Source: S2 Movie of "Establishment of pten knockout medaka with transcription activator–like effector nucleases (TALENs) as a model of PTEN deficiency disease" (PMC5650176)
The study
The authors use TALENs to mutate the two medaka genes for PTEN (ptena and ptenb), a phosphatase that antagonises PI3K-AKT signalling. They compare wild-type and mutant embryos, including their blood vessels and tails, and test what inhibitors of this pathway do in the mutants.

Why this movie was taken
It is part of the untreated wild-type reference set, for comparison with movies of mutant embryos with or without drug. It is a magnified view of the tail of the same wild-type medaka (Oryzias latipes, OK-Cab strain background) embryo shown whole in S1 Movie; no drug was given. Single panel, colour, apparently transmitted light, with no fluorescent marker described; colours appear to be those of the tissue itself. Moving images in the paper were taken on a Keyence Biorevo BZ-9000 microscope. The age of the embryo, the frame interval and the scale are not stated, and no clock or scale bar is visible. The black side bands are not part of the image.

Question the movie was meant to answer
What does the tail of an untreated wild-type embryo look like, and is there any movement within it, of what kind and where?

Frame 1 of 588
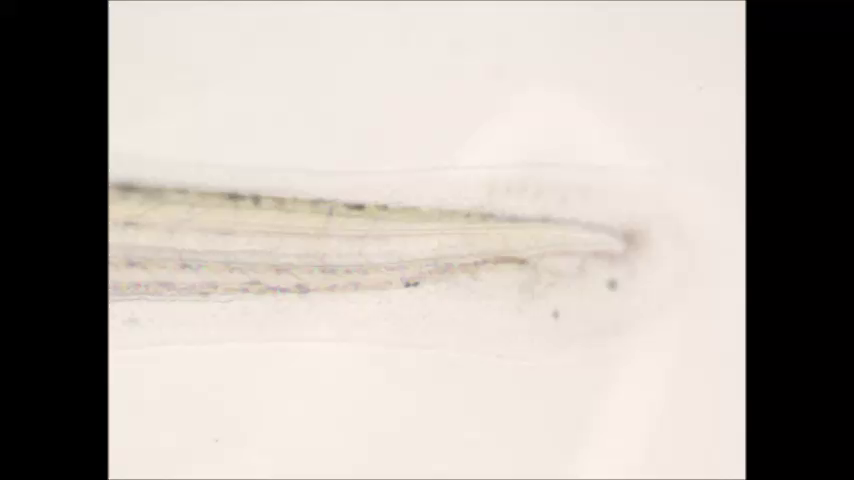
This is the tail of an untreated wild-type medaka embryo, where a beating heart, out of view, normally drives blood tailward through the caudal artery and back through the caudal vein. The tail is already well patterned. The notochord forms the clear tapering rod along the axis, with what is probably neural tube and muscle above it, and scattered pigment cells lie along the dorsal edge. A thin, transparent median fin fold surrounds this core and broadens around the tip.

Beneath the notochord, two granular tracks run lengthwise and draw together toward the tip. By position these are probably the caudal artery, just under the notochord, and the vein below it, with blood cells supplying the grain through their own absorption and refraction. The colour fringes confined to these specks may mean that they moved during exposure, but one frame cannot establish flow.

PTEN removes the PI3K product PIP3 and so restrains AKT, which in other vertebrates influences endothelial growth and survival. Both pten genes are intact here, so this embryo sets the baseline for the mutants' vessels and tail shape. The coming frames should tell whether the specks travel, in which directions, and where they turn back, and whether the tail itself twitches.

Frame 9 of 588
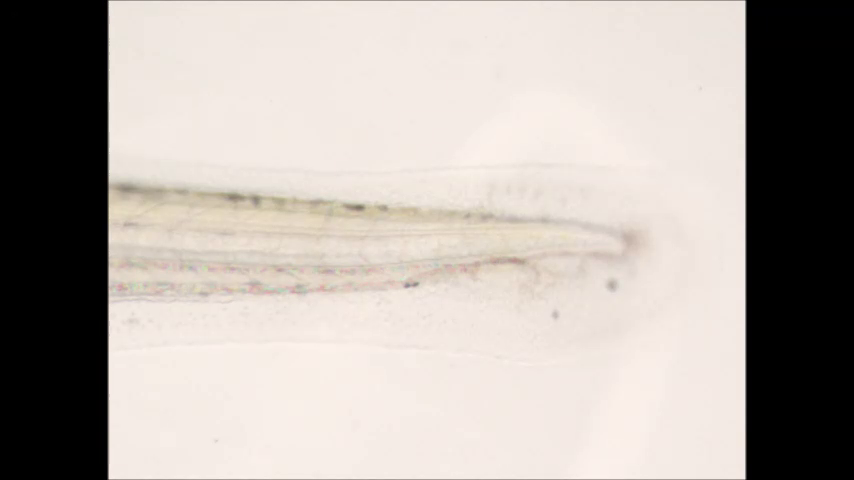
Blood is probably flowing in both tracks beneath the notochord while the rest of the tail stays still. The grain within them is replaced once in this interval, as expected if blood cells have moved on, and then only sharpens in place. The colour fringes fit cells that shift while the colour channels are captured one after another. The image sharpens overall, so the stronger fringes need not mean faster flow. One replacement is too little to follow a cell, so direction and pulsing cannot yet be read.

The pigment cells, notochord and fin-fold margins hold their positions, so no axial muscle twitch is pushing the blood here; the out-of-view heart is the likely pump. The oblique lines crossing the muscle are probably myosepta, the boundaries between its segments.

Toward the tip, the tracks converge on a darker reddish stretch under the notochord, perhaps densely packed red cells where artery connects to vein. Faint fringes also appear along the dorsal edge, possibly from compression or a small dorsal vessel.

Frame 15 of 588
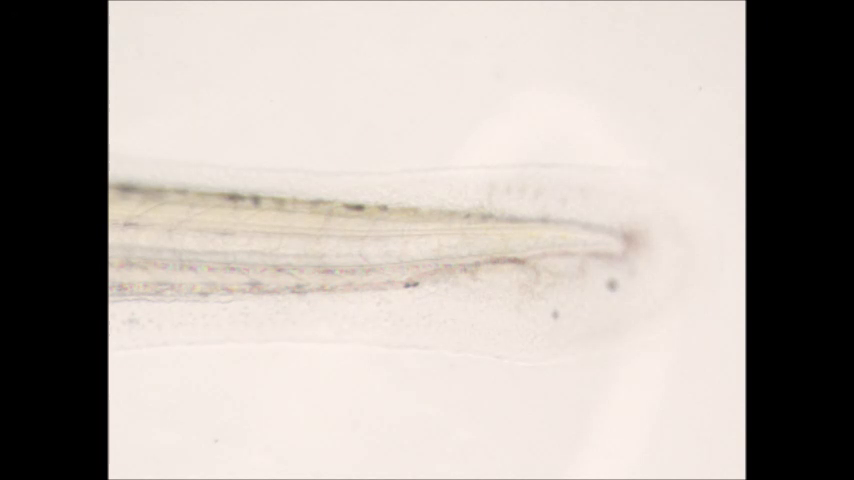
Blood keeps moving in both vessels. Midway through this short interval one of the three colour components of the image is renewed in the artery and the vein alike, and in it the grain takes a new pattern, while the other two components still show the earlier one. Each colour is therefore a separate moment, and the fringes are successive positions of the same moving cells. The fringes weaken in the presumed vein and hardly change in the presumed artery, but with just one component renewed this difference says nothing reliable about speed and should not be read as a pause between heartbeats.

With less fringing, small dark patches along the vein stand out. They stay fixed while the grain around them changes, so they are probably pigment cells beside the vessel rather than blood cells. The darker stretch near the tip also holds its form, so it could be a vessel with slow or packed cells, or stationary pigment. The notochord, muscle boundaries and fin fold remain still, so no tail twitch contributes to the change.

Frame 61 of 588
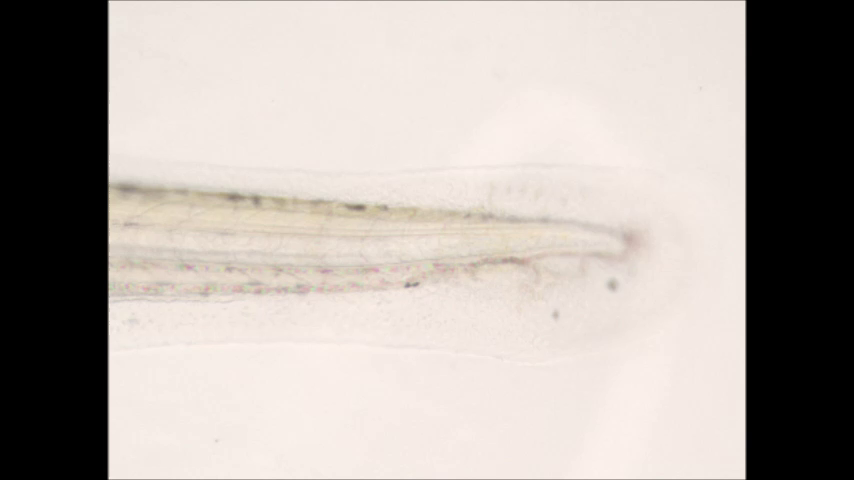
Blood now shows its direction: cells in the upper vessel move toward the tail tip and cells in the lower one move back toward the trunk. This confirms them as caudal artery and caudal vein. The camera renews one colour component about every eight frames, and from one renewal to the next the arterial grain shifts tailward and the venous grain shifts trunkward by a smaller step, so the artery runs faster. The notochord, muscle boundaries and pigment patches beside the vein hold still.

Fringing is strong again in both vessels, which fits steady flow rather than a slowdown in the vein. The fringed grain extends along the artery to the dark stretch near the tip, so moving cells reach the region where artery and vein probably connect. The turn itself is not resolved, and the sampling is too coarse to read a heartbeat.

The fine oblique lines between the vessels stay fixed and are probably ventral muscle boundaries rather than blood streams. The fin fold also stays still, so no twitch is visible.

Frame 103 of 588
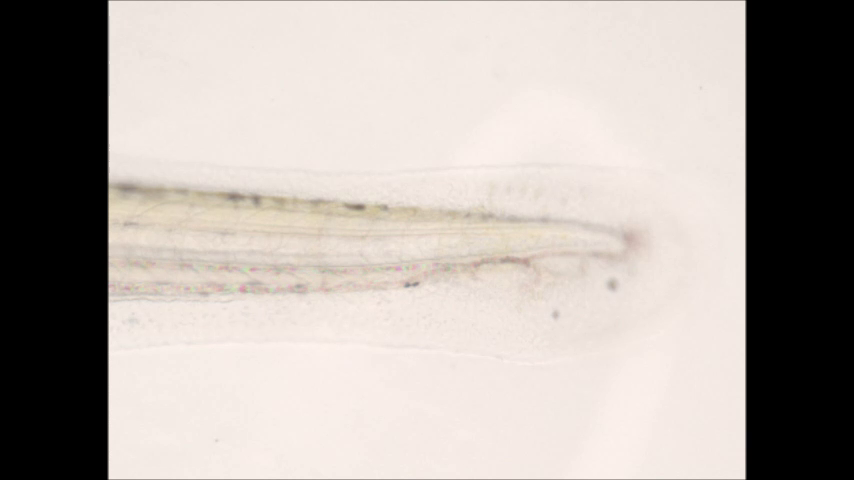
Blood flows tailward in the caudal artery and trunkward in the caudal vein, and its return route near the tip is now traceable. A faint reddish strand climbs from the vein, past the paired pigment spots, to the dark stretch beneath the notochord. Cells in both strand and stretch creep toward the trunk, so these are the most caudal part of the vein, carrying blood back. The stretch is slowest, which leaves its cells little fringing and lets it look like fixed pigment. The turn out of the artery is not seen.

Blood also circulates between the muscle segments. In two thin vessels crossing the muscle from the dorsal edge, faint specks descend slowly, as in veins. Such intersegmental vessels link the dorsal side of the tail to the axial vessels in other fish.

Pigment, muscle boundaries and fin fold hold still. A pattern can persist in place for several frames while its fringes change, because the colours are renewed one at a time; fringe strength is therefore a poor guide to speed.

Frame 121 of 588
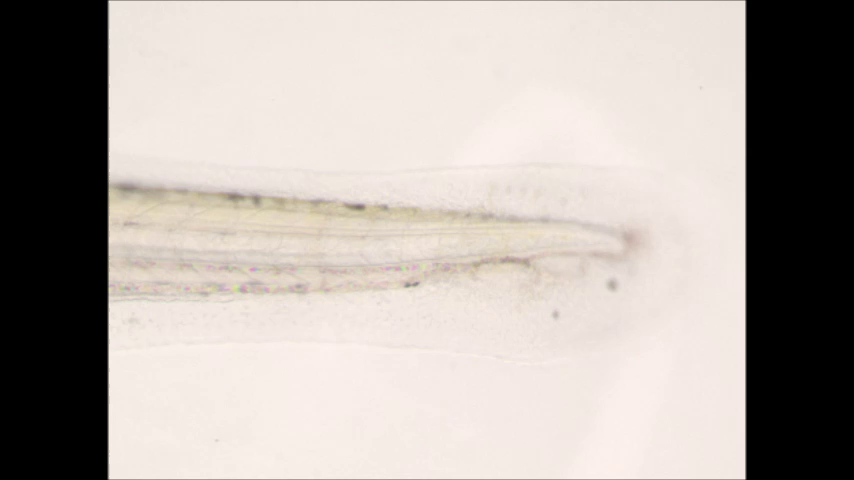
Blood keeps flowing tailward in the artery and trunkward in the vein, with no change in the state of the system. A compact clump of cells gives the vein its strongest fringes and edges trunkward along it, so these are travelling cells rather than a fixed patch. The notochord, pigment patches and fin fold stay put, so neither muscle twitching nor drift of the embryo explains the movement.

The vein's grain is again denser toward the trunk and sparser in the last stretch before the paired pigment spots, whereas the artery's remains distinct at that level. The intersegmental vessels offer one reason: specks keep descending in two of them, so the vein probably gathers dorsal blood along its way forward. A thinner or less focused vein near the tip would look similar.

The strand beyond the pigment spots looks less red, yet its grain still moves toward the vein, so its tint is weak evidence for blood content.

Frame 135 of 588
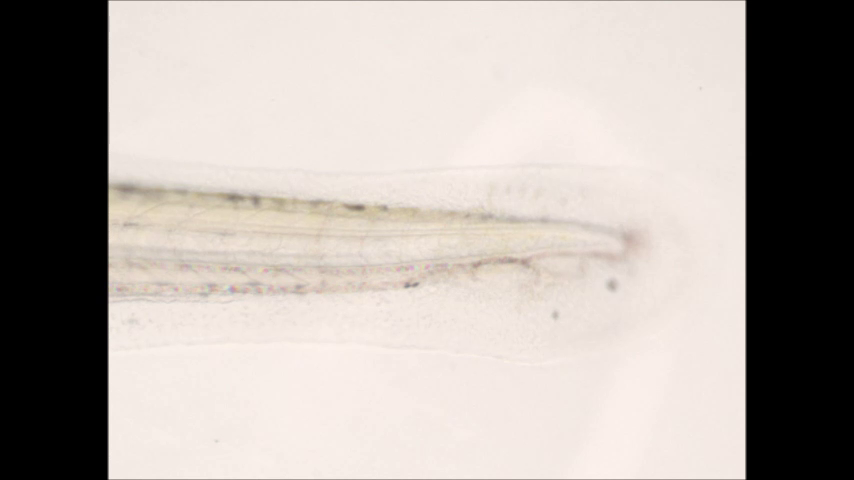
Blood continues tailward in the caudal artery and trunkward in the vein without any visible change in the circulation. The strong spot in the vein is the same moving clump of cells: it has advanced a little farther trunkward past the pigment patches, while the patches, muscle boundaries and fin fold stay fixed. Its changing fringe colours reflect which colour component was renewed last.

A dark clump is also descending the short vessel that runs from artery level down toward the vein, in line with the trunkward one of the two descending intersegmental vessels. That vessel therefore appears to drain dorsal blood into the vein, crossing the artery on the way. Farther toward the tip, a speck has climbed a third, fainter intersegmental vessel, so some of these vessels carry blood up and others bring it down.

The vein's grain remains finer toward the paired pigment spots. The strand looks redder again, but so does the surrounding tissue, so its tint adds little. Its grain keeps moving toward the vein.

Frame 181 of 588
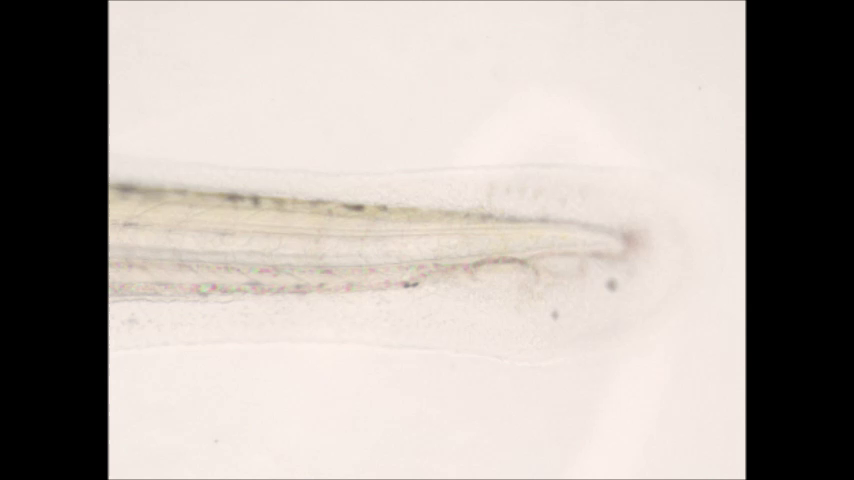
Blood continues tailward in the artery and trunkward in the vein, with the circulation unchanged. The clump of cells in the vein has moved on toward the trunk by more than the spacing between the two vessels and now passes another pigment patch. It can be followed through successive renewals of the image, so it directly shows venous return. The muscle boundaries, pigment patches and fin fold stay fixed, and the tail muscle is not visibly twitching.

The dark clump in the short vessel between artery and vein has sunk to the vein's upper edge, which supports drainage of this intersegmental vessel into the vein. It moves far more slowly than cells in either axial vessel, as would be plausible in a narrow side vessel.

Arterial grain again reaches the start of the dark stretch beneath the notochord. Within the stretch cells creep trunkward, and a dense mass of them has lingered at its far end before thinning. How blood gets from the artery into this venous root is still unresolved.

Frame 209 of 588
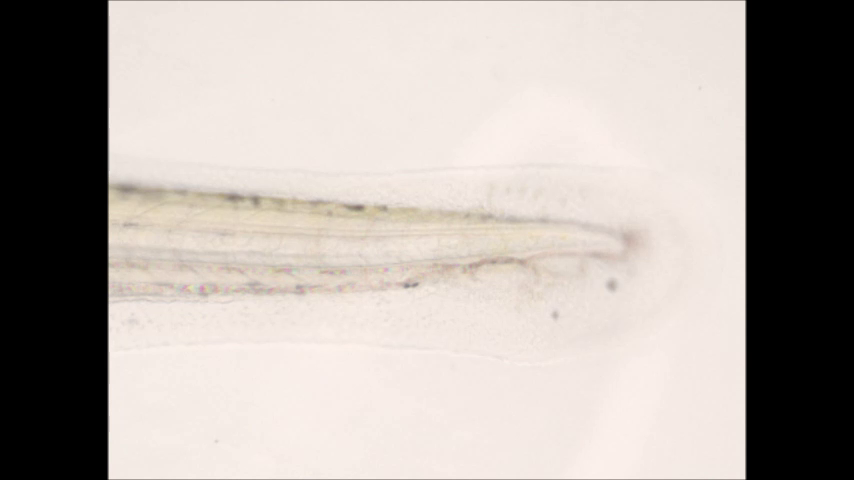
Blood keeps flowing tailward in the artery and trunkward in the vein, with no lasting change in the circulation. The clump of cells in the vein is now passing a pigment patch and continues slowly trunkward, so the strong contrast there comes mainly from moving cells, although the pigment adds to it. The clump that was sinking through the intersegmental vessel has reached the vein and can no longer be told apart from the venous stream, which supports this vessel draining into it.

The pattern in each vessel persists while one colour component after another is renewed, so its apparent fading is not a pause between heartbeats. Muscle boundaries, pigment patches and fin fold hold still.

Close to the dark stretch beneath the notochord, the artery now shows clearly less grain than shortly before, while the colour renewals continue as usual. Fewer cells are probably passing there at this moment. The turn into the vein remains unresolved.

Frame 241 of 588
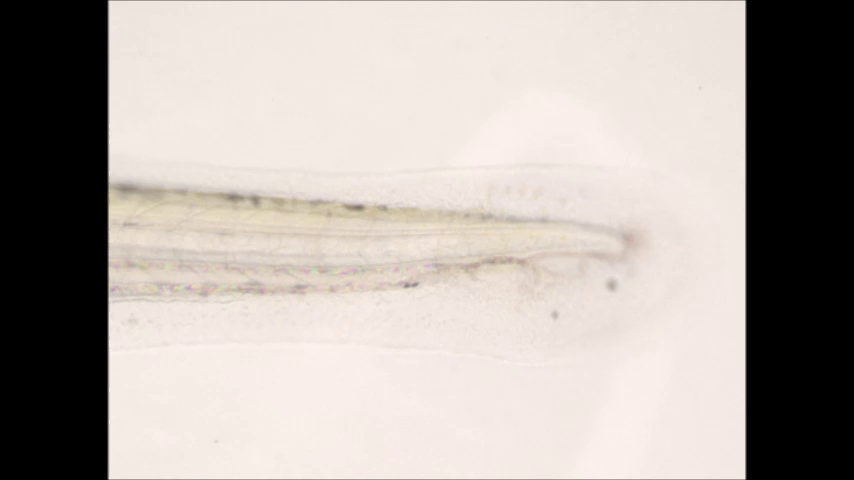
Blood keeps flowing through both vessels in their opposite directions, with no lasting change in the circulation. The clump of cells in the vein has left the pigment patch behind and moved farther trunkward, and other cells follow it in order, so venous return is continuous rather than a single passing group. The muscle boundaries, pigment patches and fin fold hold still, so the tail muscle is not visibly contributing to the movement.

The artery carries some fringed grain almost to the dark stretch beneath the notochord, but still less than earlier in the movie, so cells remain sparser there without being absent. Tailward flow in the artery continues past the level where the strand leaves the vein.

In the strand the grain moves steadily toward the vein, and in the dark stretch beyond it moves the same way but more slowly. Returning cells therefore speed up as they pass from the tip-most vein toward the trunk.

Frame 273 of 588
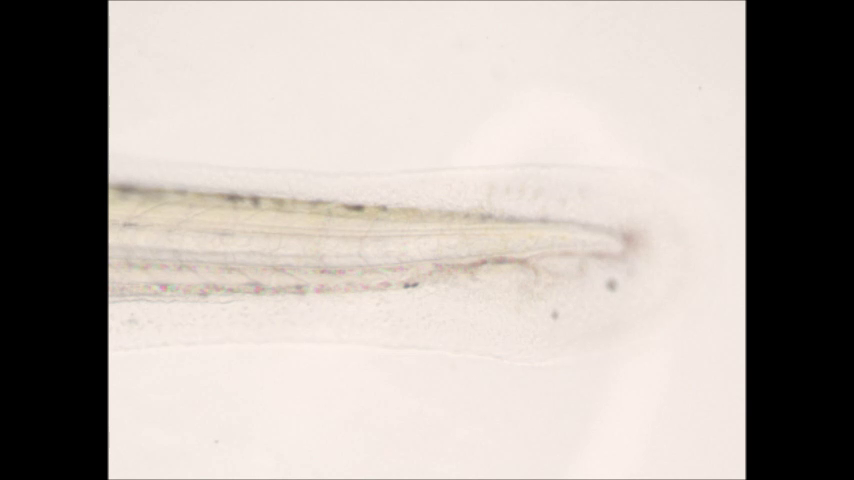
Blood keeps flowing tailward in the artery and trunkward in the vein, with no lasting change in the circulation. The vein's grain forms more separate clumps, so blood cells pass unevenly spaced. The strongest clump is the one followed over the preceding intervals; it has advanced farther trunkward, well away from the pigment patch it passed. The notochord, muscle boundaries, pigment patches and fin fold hold still.

Near the paired pigment spots the vein's last stretch carries more grain than before, so more cells are entering from the tip. Near the dark stretch beneath the notochord, arterial grain is again sparse, and a thin brownish branch curving ventrally stands out more clearly. A dark speck lies in this branch, but it hardly shifts over the interval. The branch is probably a small vessel with very slow cells or a pigment-cell process; its flow cannot be read.

Specks continue to descend in two intersegmental vessels toward the axial vessels.

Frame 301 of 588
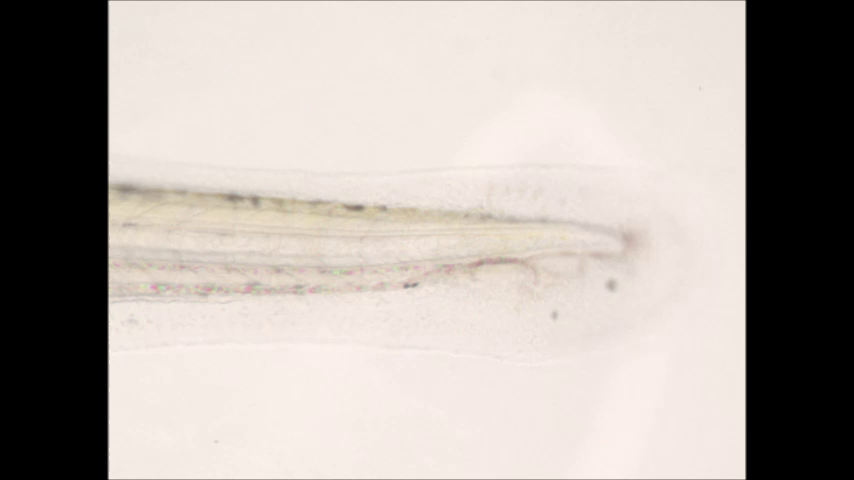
Blood keeps flowing in both axial vessels, and the dark stretch beneath the notochord again shows moving cells. Fringed grain appears within it, and its light and dark clumps shift slowly trunkward. The stretch is therefore a perfused vessel, the tip-most part of the vein, rather than stationary pigment, although pigment along it may add to its darkness. Fringes strengthen along both vessels at the same time because the whole image has just been refreshed, so this is clearer evidence of flow rather than new flow.

The thin branch curving ventrally from this stretch keeps its shape and shows only faint dark specks, so whether it carries blood remains open. The clump of cells in the main vein has moved a little farther trunkward; the vein's grain is densest toward the trunk and finer near the paired pigment spots.

The notochord, muscle boundaries and fin fold hold still, with no visible twitch. Where arterial cells turn into this venous stretch remains unresolved.

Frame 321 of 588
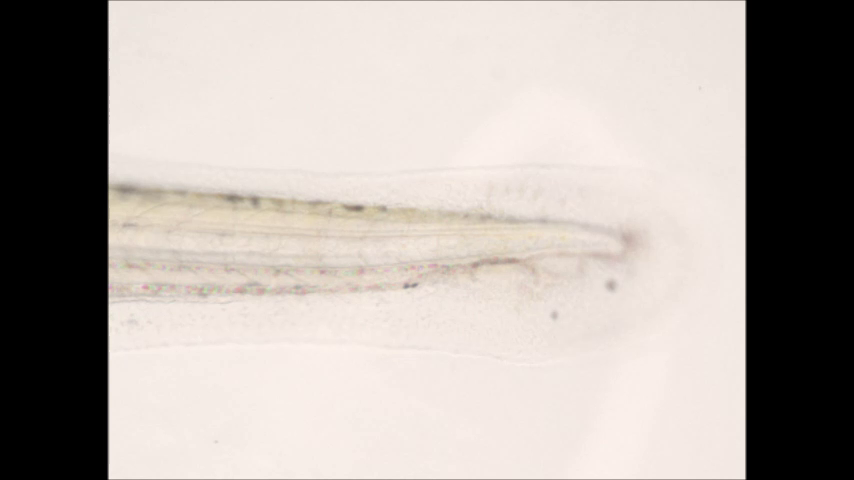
Blood keeps flowing tailward in the caudal artery and trunkward in the caudal vein, with no visible change in the circulation. The notochord, muscle boundaries, pigment patches and fin fold stay fixed.

The fringes within the dark stretch beneath the notochord have mostly gone, yet light and dark clumps of cells are still there in its brightness. Cells in this stretch move several times more slowly than in the artery, so their colour images nearly coincide and fringe little. The loss of fringes is therefore not a sign that cells have stopped passing. The artery just trunkward of the stretch carries distinct grain, more than in the preceding interval, so its supply of cells varies from moment to moment.

A dark speck lies at the start of the thin ventral branch. It may be a slow cell near the point where the branch meets the stretch, but no movement along the branch can be followed. Specks continue down the intersegmental vessels, and the strand still passes cells to the vein.

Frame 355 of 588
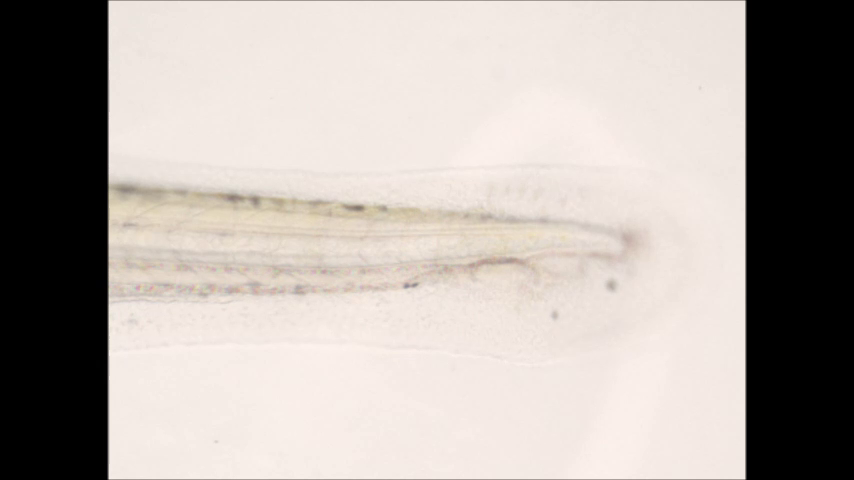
Blood keeps flowing tailward in the artery and trunkward in the vein, with the circulation unchanged. The grain in both vessels shifts a small step at each renewal of a colour component, and the clump followed in the vein has moved still farther toward the trunk. The apparent fading in place between renewals is not a slowing of flow. The pigment patches, muscle boundaries and fin fold hold still.

As the fringes weaken, the dark stretch beneath the notochord and its thin ventral branch stand out as one smooth, continuous arch. Cells in the stretch move trunkward, so it is a vessel, and the branch is probably a small tributary joining its far end. The dark speck at the start of the branch is no longer there, which would fit a slow cell moving on, though it was not followed. Pigment cells lying along a vessel could add to the arch's colour.

How arterial blood enters this venous arch is still not seen.

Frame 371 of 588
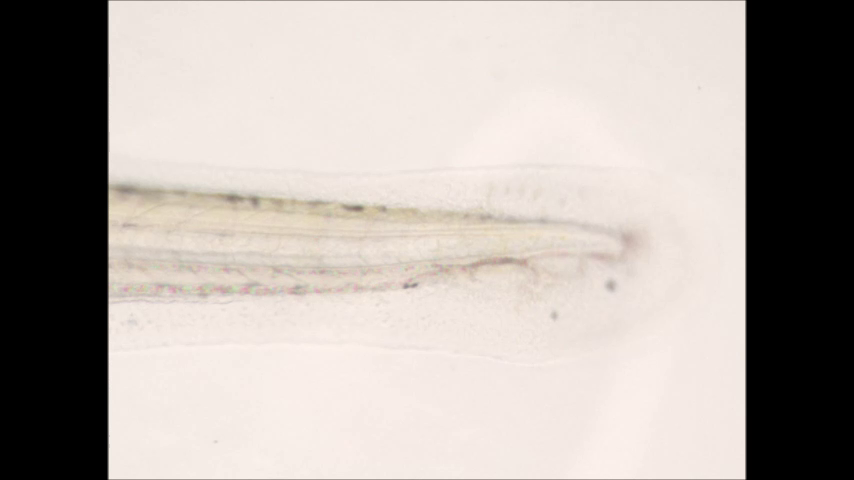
Blood keeps flowing tailward in the caudal artery and trunkward in the vein, and it also moves in finer vessels between them and the dorsal edge. The notochord, muscle boundaries, pigment patches and fin fold hold still. Fringed arterial grain again reaches the start of the dark stretch beneath the notochord, and cells within that stretch creep back toward the trunk.

Three thin intersegmental vessels cross the muscle in this part of the tail. Specks descend slowly in two of them, while in a third, nearer the tip, a speck climbs. Blood therefore probably rises from the artery in some segments and drains to the vein in others, as in zebrafish, where arterial and venous intersegmental vessels occur in roughly equal numbers (PMC6737902). These vessels are so thin and faint that their flow is easily missed.

No moving grain appears in the fin fold. In other fish larvae, such a thin fold is served largely by diffusion, and the same probably applies here.

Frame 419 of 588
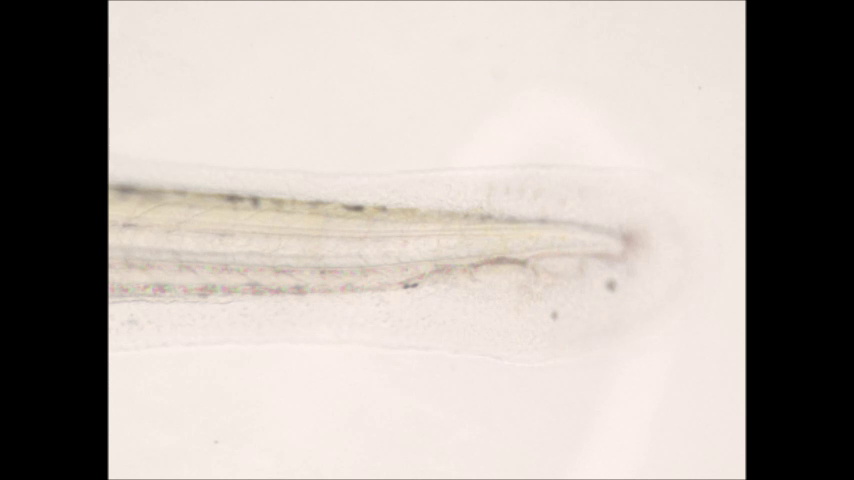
Blood keeps flowing in its opposite directions in the axial vessels, and the side circuit through the dorsal tail is now clearest. Specks climb the intersegmental vessel nearest the tip, grain along the dorsal edge drifts slowly trunkward, and specks descend in the next vessels. Blood thus probably rises, runs forward in a dorsal longitudinal vessel and drains toward the vein. The notochord, muscle boundaries, pigment patches and fin fold hold still.

The vein's grain stays strong toward the trunk but is sparse in the last stretch before the paired pigment spots, where it was about twice as strong some 100 frames earlier. Fewer cells are probably passing near the tip at this moment, as their uneven spacing allows. The reddish-brown strand past the pigment spots looks continuous with the dark stretch, and its remaining grain still moves toward the vein.

A dark spot in the artery keeps its place, so it is more likely fixed pigment than a travelling cell. It lies where a descending intersegmental vessel crosses the artery.

